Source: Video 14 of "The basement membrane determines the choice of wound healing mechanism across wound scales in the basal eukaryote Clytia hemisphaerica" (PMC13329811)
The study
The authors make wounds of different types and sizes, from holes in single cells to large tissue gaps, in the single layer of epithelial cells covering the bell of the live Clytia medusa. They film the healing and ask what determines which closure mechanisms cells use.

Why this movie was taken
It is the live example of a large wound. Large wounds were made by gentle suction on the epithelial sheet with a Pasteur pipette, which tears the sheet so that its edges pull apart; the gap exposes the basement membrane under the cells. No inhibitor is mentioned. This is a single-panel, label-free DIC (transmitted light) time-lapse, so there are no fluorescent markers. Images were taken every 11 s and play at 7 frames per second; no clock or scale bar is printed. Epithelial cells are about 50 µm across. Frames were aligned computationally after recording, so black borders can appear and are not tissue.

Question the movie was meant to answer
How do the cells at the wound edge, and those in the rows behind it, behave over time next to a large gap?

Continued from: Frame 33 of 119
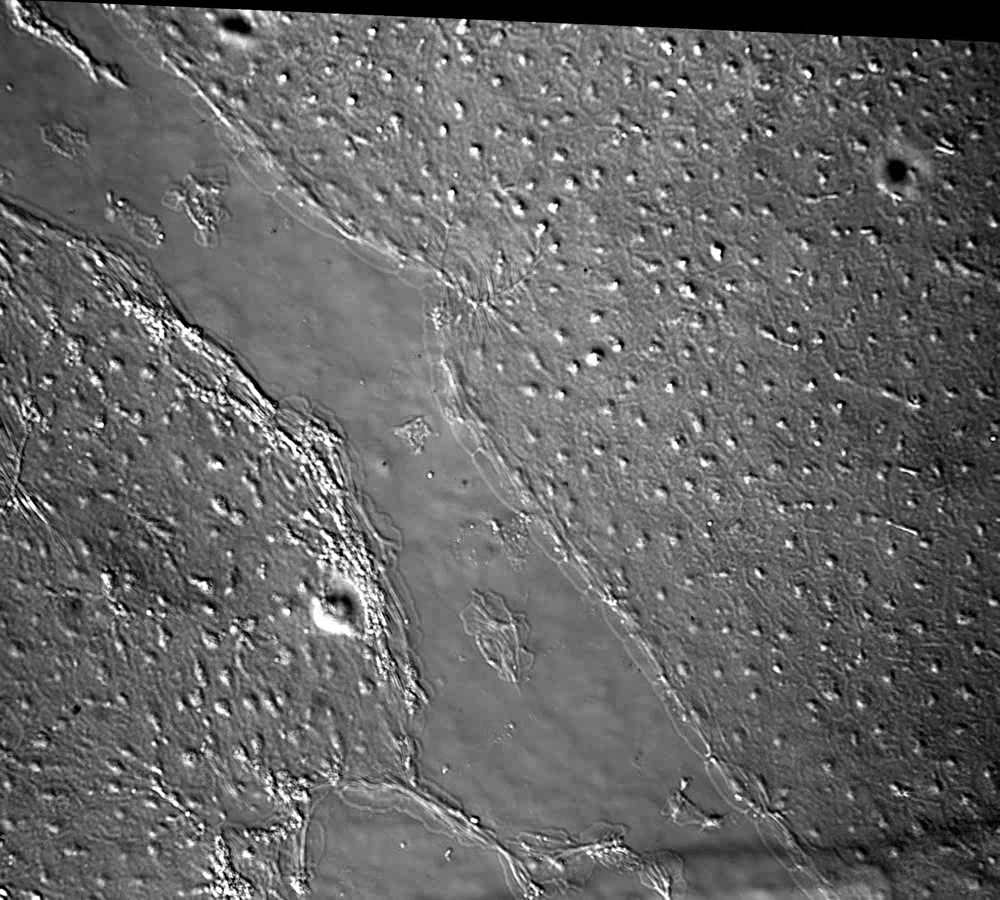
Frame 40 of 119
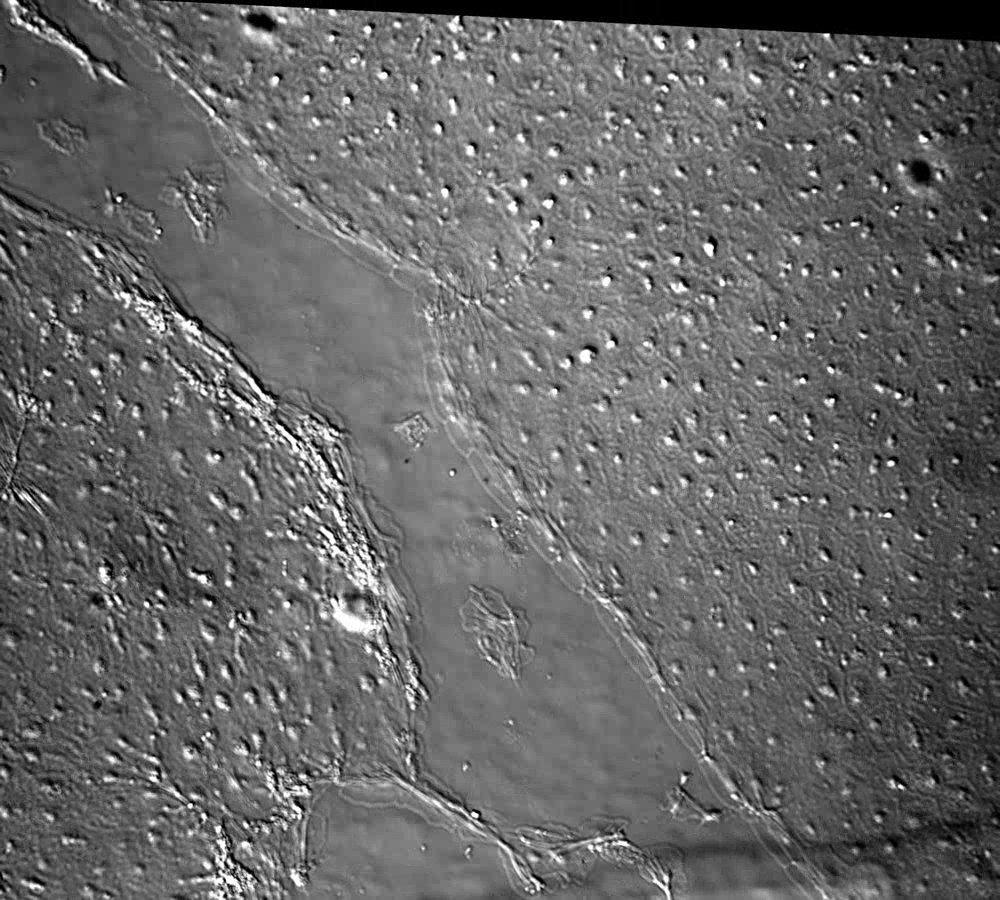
Both margins keep crawling, and the rows behind keep coming with them. Over 77 s the stranded clumps end at nearly the same spacing, while the smoother margin gains roughly a sixth of a cell width on them along most of its length. Refractile spots several rows back move toward the gap by more than half as much, so the tissue advances largely as a unit. The lamellae now appear to meet the granular clump, and the front closes on the nearer arm of the branched clump.

The notch folds become fewer and fainter, suggesting that forward movement is drawing out slack. The oblique creases deep in the sheet, by contrast, disappear within about 20 s. That is too abrupt for slow crawling, and it coincides with a small passing bell flex, in which the clumps draw together by about half a percent and then recover. They were therefore probably short-lived buckles, not sustained tension wrinkles as I suggested might be the case.

The ridged margin, still piled up, creeps forward by about half to two-thirds as much as the smoother one. The bright-haloed body beside it moves with the other optical marks, not as a migrating cell.

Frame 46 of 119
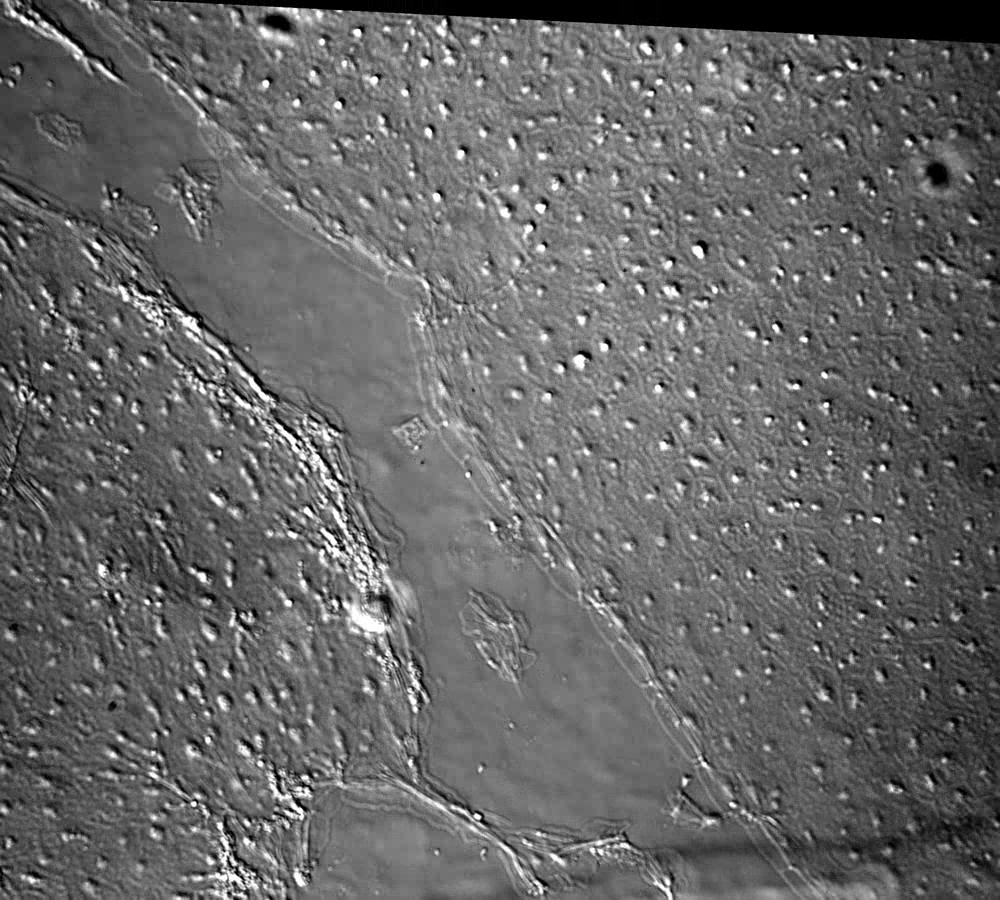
The bell flexes again, more weakly than before, while the smoother margin keeps crawling. The stranded clumps first draw together by about 1%, then spread over the next 45 s to about 2% beyond their starting distance, and partly settle back. Refractile spots deep in the intact sheet strain in step, so part of their shift toward the gap is passive. Net of this, marginal cells gain roughly a tenth to a fifth of a cell width on the clumps, and the nearest rows keep pace and keep their neighbours.

Below the notch, the lamella is close to or touching the small diamond-shaped clump, the front has begun to overlap the granular one farther along, and beyond that it touches the nearer arm of the branched clump. None of these contacts visibly halts the neighbouring front. Whether the cells pass over this material, push beneath it or join with it cannot be seen here.

The radiating notch folds are now nearly gone, while faint lines remain parallel to the edge. Crawling has probably pulled out much of the slack lying along the margin.

The piled-up margin opposite also ends nearer the gap by about a tenth of a cell width, though bell strain could account for some of that.

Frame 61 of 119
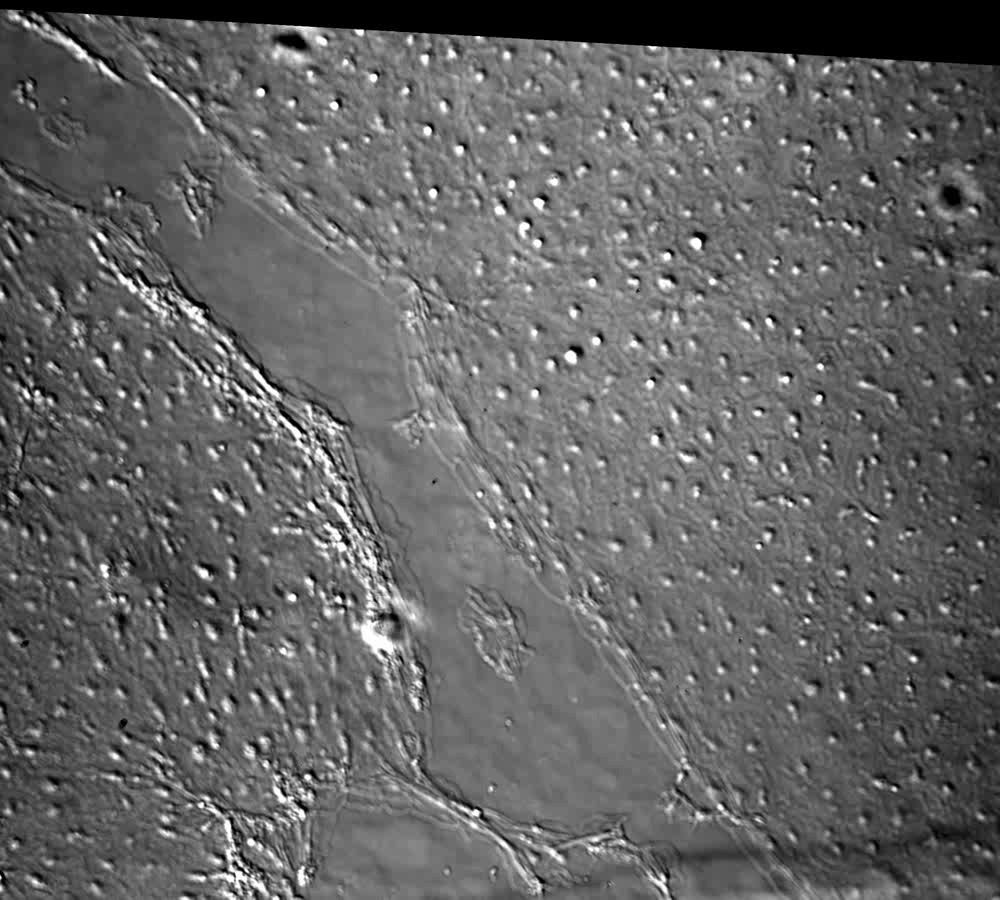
The smoother margin is still crawling steadily, and the cells are now taking in the debris along its path. Over 165 s, with the stranded clumps holding almost the same spacing, the front gains roughly a quarter to half a cell width, without any jump. Refractile spots a few rows back move toward the gap by a comparable amount, while deeper spots move less. This fits an advancing front drawing its followers forward, although crawling by those followers is not excluded.

The granular clump now lies within the advancing fringe, and lamellae flank the diamond-shaped clump, whose outline becomes ragged. The front also reaches the branched clump near the lower end. These contacts neither stop the front nor obviously speed it up.

Across the gap, the ridged margin creeps forward and its upper fringe meets a stranded clump. Its tissue remains piled up, so unfolding is evidently not required before lamellae can advance. Closure is still uneven, but both sides contribute.

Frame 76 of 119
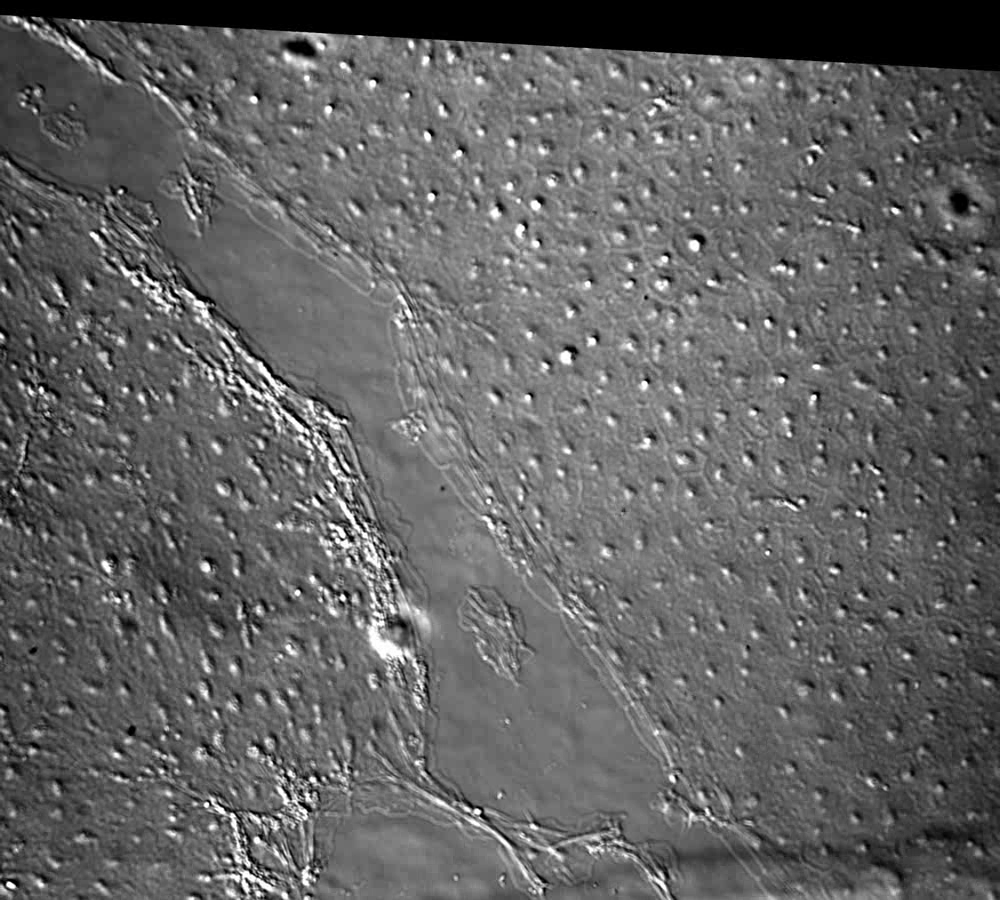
The smoother margin keeps crawling at close to its earlier pace, gaining roughly a quarter to a third of a cell width in 165 s while the stranded clumps hold nearly the same spacing. Its front stays divided into broad, scalloped lamellae, including rounded lobes at the notch and just below the diamond-shaped clump. That shape fits traction shared among many cells better than a single taut actin cable, which would tend to smooth the outline, although DIC cannot rule out contractile actin behind it.

From the notch toward the branched clump, refractile spots about four rows back move more than half as far as the front and spots six rows back about a third as far; on the other side of the notch movement fades faster. Several curved lines now run parallel to the edge behind the front. Spot spacing there shows no shortening toward the gap, so they are hard to explain as bunching; they may be lamellae of following cells sliding beneath their neighbours.

The upper front reaches the large stranded clump. The ridged margin gains about half as much as the smoother one, its rows moving together, and its fringe merges with the small clump it had met.

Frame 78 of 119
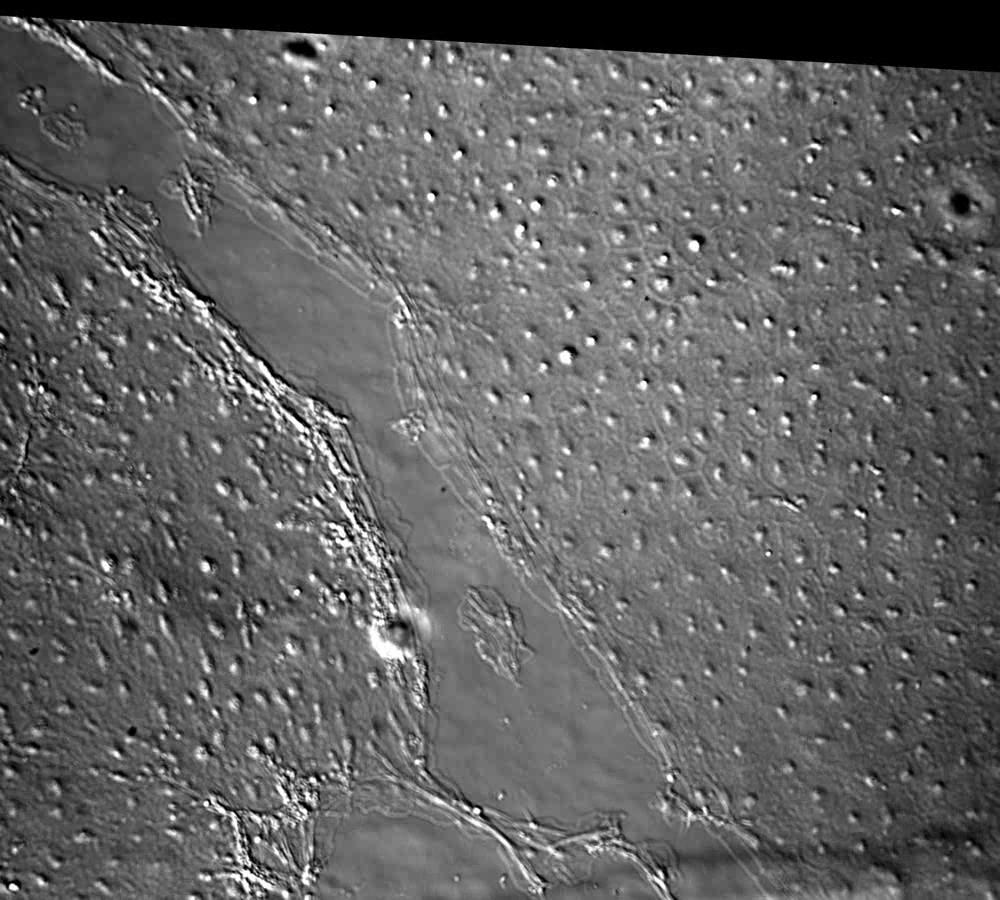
The marginal cells show no resolvable gain over these 22 s. At the pace of the previous few minutes, they would cover only a few hundredths of a cell width, so this fits continued slow crawling but cannot rule out a brief pause. The lamellae keep their lobes on both sides of the diamond-shaped clump, and the stranded clumps hold their spacing, so there is no sign of retraction, sudden contraction or another bell flex.

A slight focus shift makes polygonal cell borders clearer in the intact sheet, where several refractile spots each sit within one outline. This supports reading the spots as nuclei or perinuclear material, roughly one per cell, and so as markers of cell position. The cells outlined there, many rows from the gap, remain closely packed without obvious elongation toward it. Any pull from the front is therefore not visibly stretching them, though low tension and shared crawling would look alike here.

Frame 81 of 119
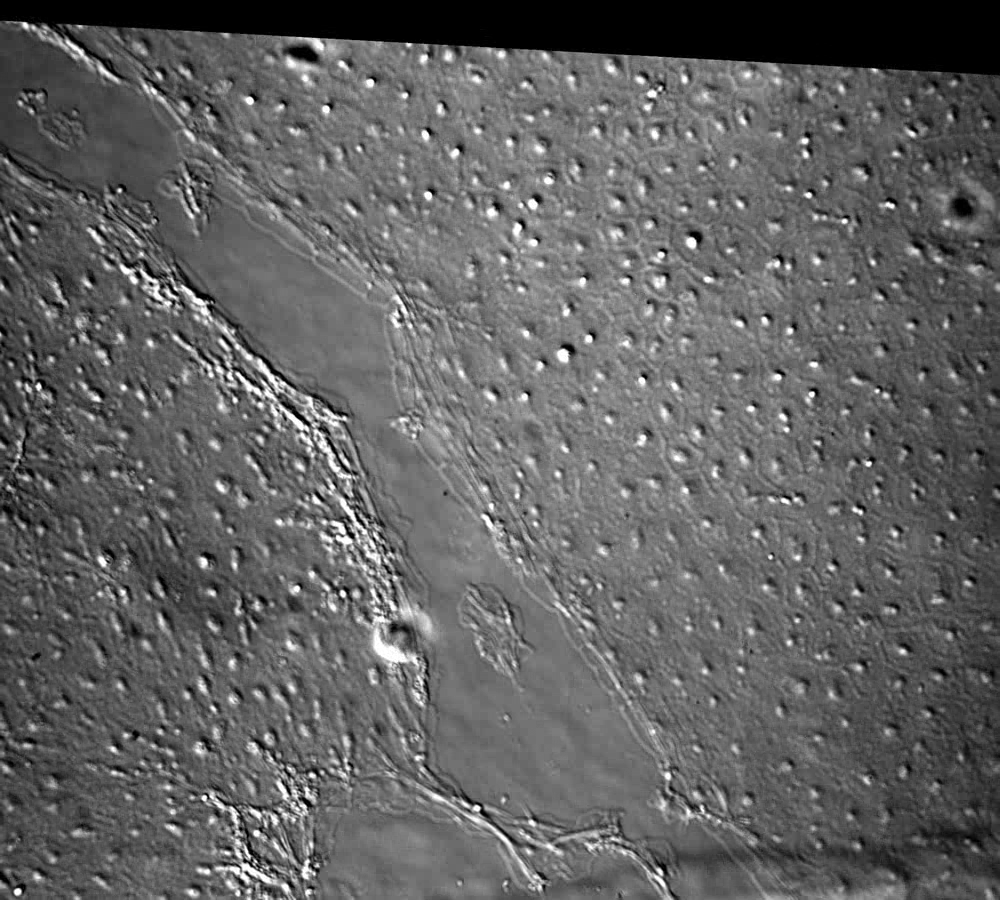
The bell flexes once more, briefly, while closure makes little resolvable progress. Within the first 11 s the stranded clumps draw together along the gap by about 1.5%, and the sheets on both sides shorten by about 1% in that direction while widening as much across it. Over the next 22 s this strain almost fully reverses. It is a smaller event than the first flex and too abrupt for cell crawling.

Deep in the intact sheet, several short creases many rows from the gap change with it: thin oblique ones break into rows of beads, and some fade. They keep much of that new form after the strain has gone, so these small buckles do not simply spring back. The cells around them keep their neighbours and packed polygonal outlines, so the sheet takes up the strain locally without tearing or rearranging.

At both margins the lamellae stay spread, so adhesion again survives. Once the strain has reversed, the smoother margin is slightly nearer the clumps, by less than a tenth of a cell width, about what slow crawling would give in 33 s.

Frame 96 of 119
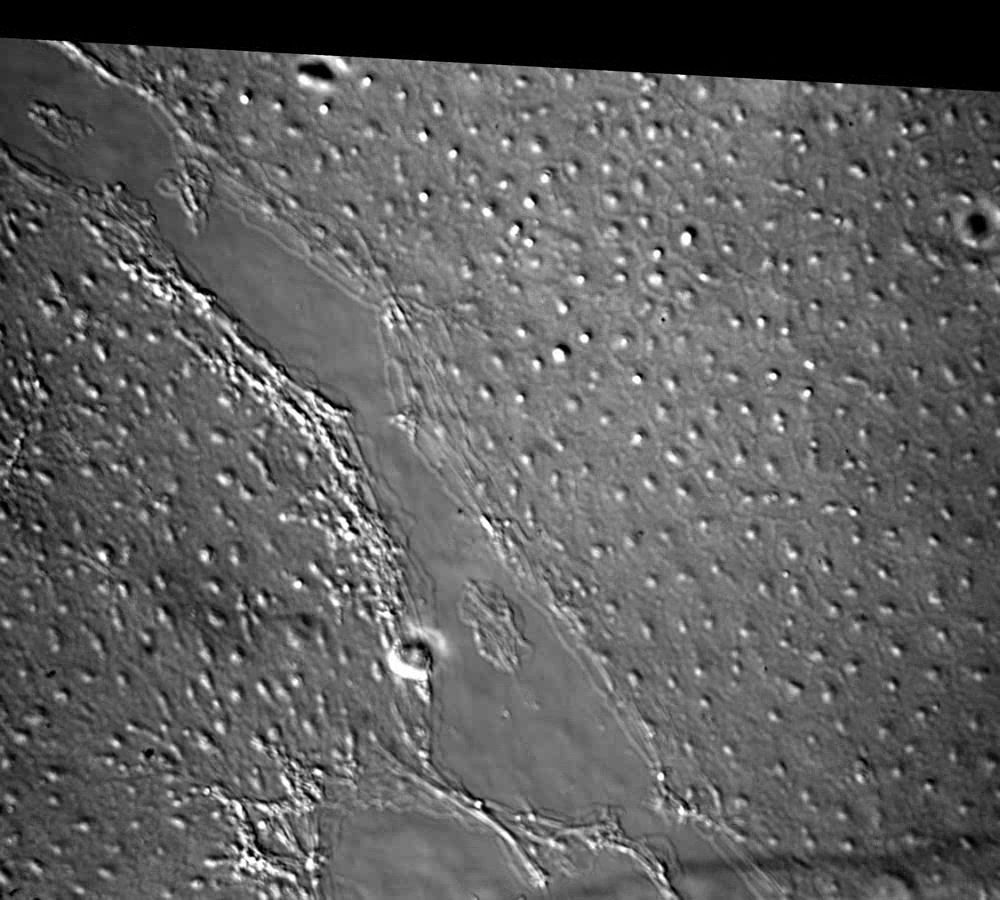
The smoother margin is still advancing as a coherent sheet, but now unevenly. Over 165 s its front gains about a quarter of a cell width between the granular clump and the branched clump, and only about a tenth around and beyond the notch. Along the faster stretch, refractile spots many rows back shift toward the gap by more than half as much as the front and keep their neighbours, so little extra stretch is building up. Movement this deep suggests long-range transmission of pull, crawling by followers, or both. The bell flexes slightly about halfway through, by under 1%, and recovers without tearing the margin free.

The small granular clump is now more compact and moves with the front, so the cells seem to carry or absorb it. Farther out, the large clump's trailing tail fades and the clump at the wide end draws together, suggesting that living, contractile cells remain in them. The changing clumps are therefore imperfect position references.

Behind the front, curved lines parallel to the edge are more numerous, several of them as long as one cell is wide. The piled-up margin opposite keeps its thin fringe but gains little, and closure stays lopsided.

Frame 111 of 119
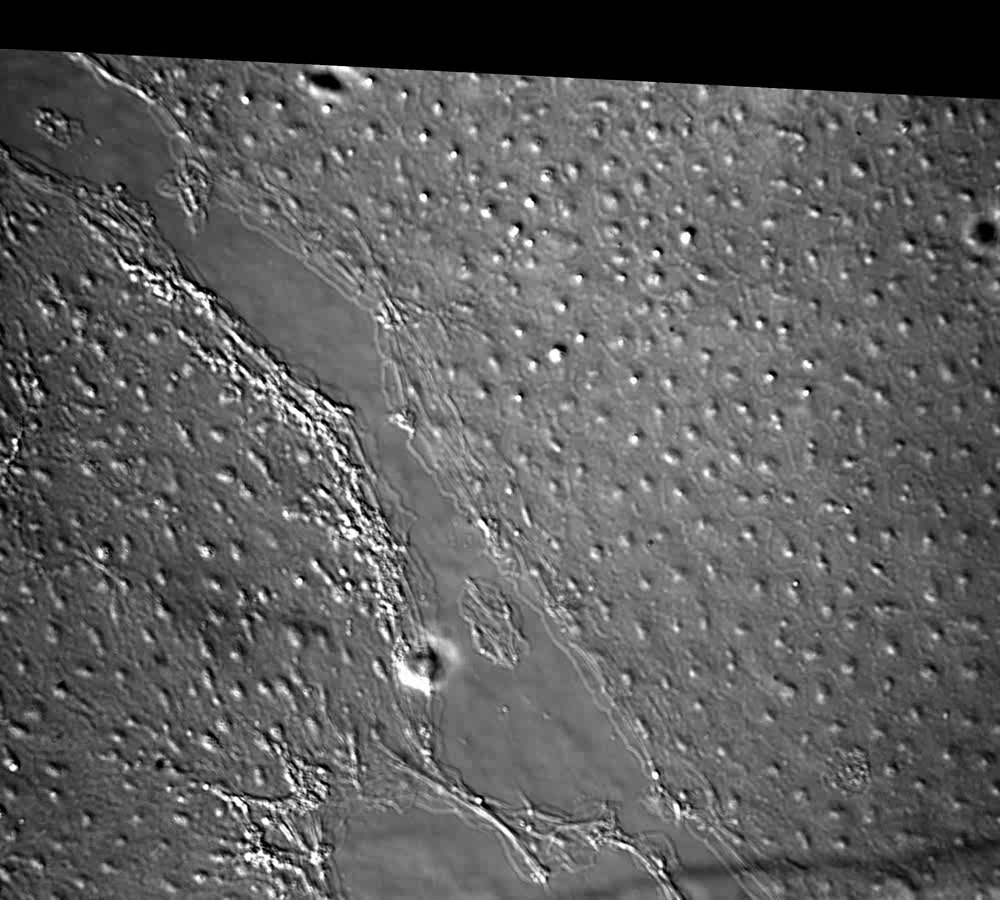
The smoother margin is now nearly at a standstill. In 165 s its stretch toward the branched clump gains only about a tenth to a sixth of a cell width, the lamellae nearly meeting the large clump's upper side, and the rest barely gains. Refractile spots several rows back shift by less than a tenth of a cell width and keep their neighbours. The ridged margin and the spots behind it stop.

Curved lines parallel to the edge stand out more behind the lamellae. Sharper focus may contribute, but the spots there are not drawing closer together, so new bunching is unlikely. Several of the lines have the length and curve of single-cell fronts, so submarginal cells may be extending lamellae beneath their neighbours; DIC cannot show which layer they lie in. In Clytia, wounding raises actin at the edges of cells 3-4 rows back, which has been proposed to reflect such cryptic lamellipodia (PMC10620158).

The clump at the wide end compacts further, consistent with living, contractile cells. Far behind the margin, granular texture spreads from around one spot already present in the sheet until it fills about a cell's width. A cell damaged in place is therefore more likely than debris settling from above.

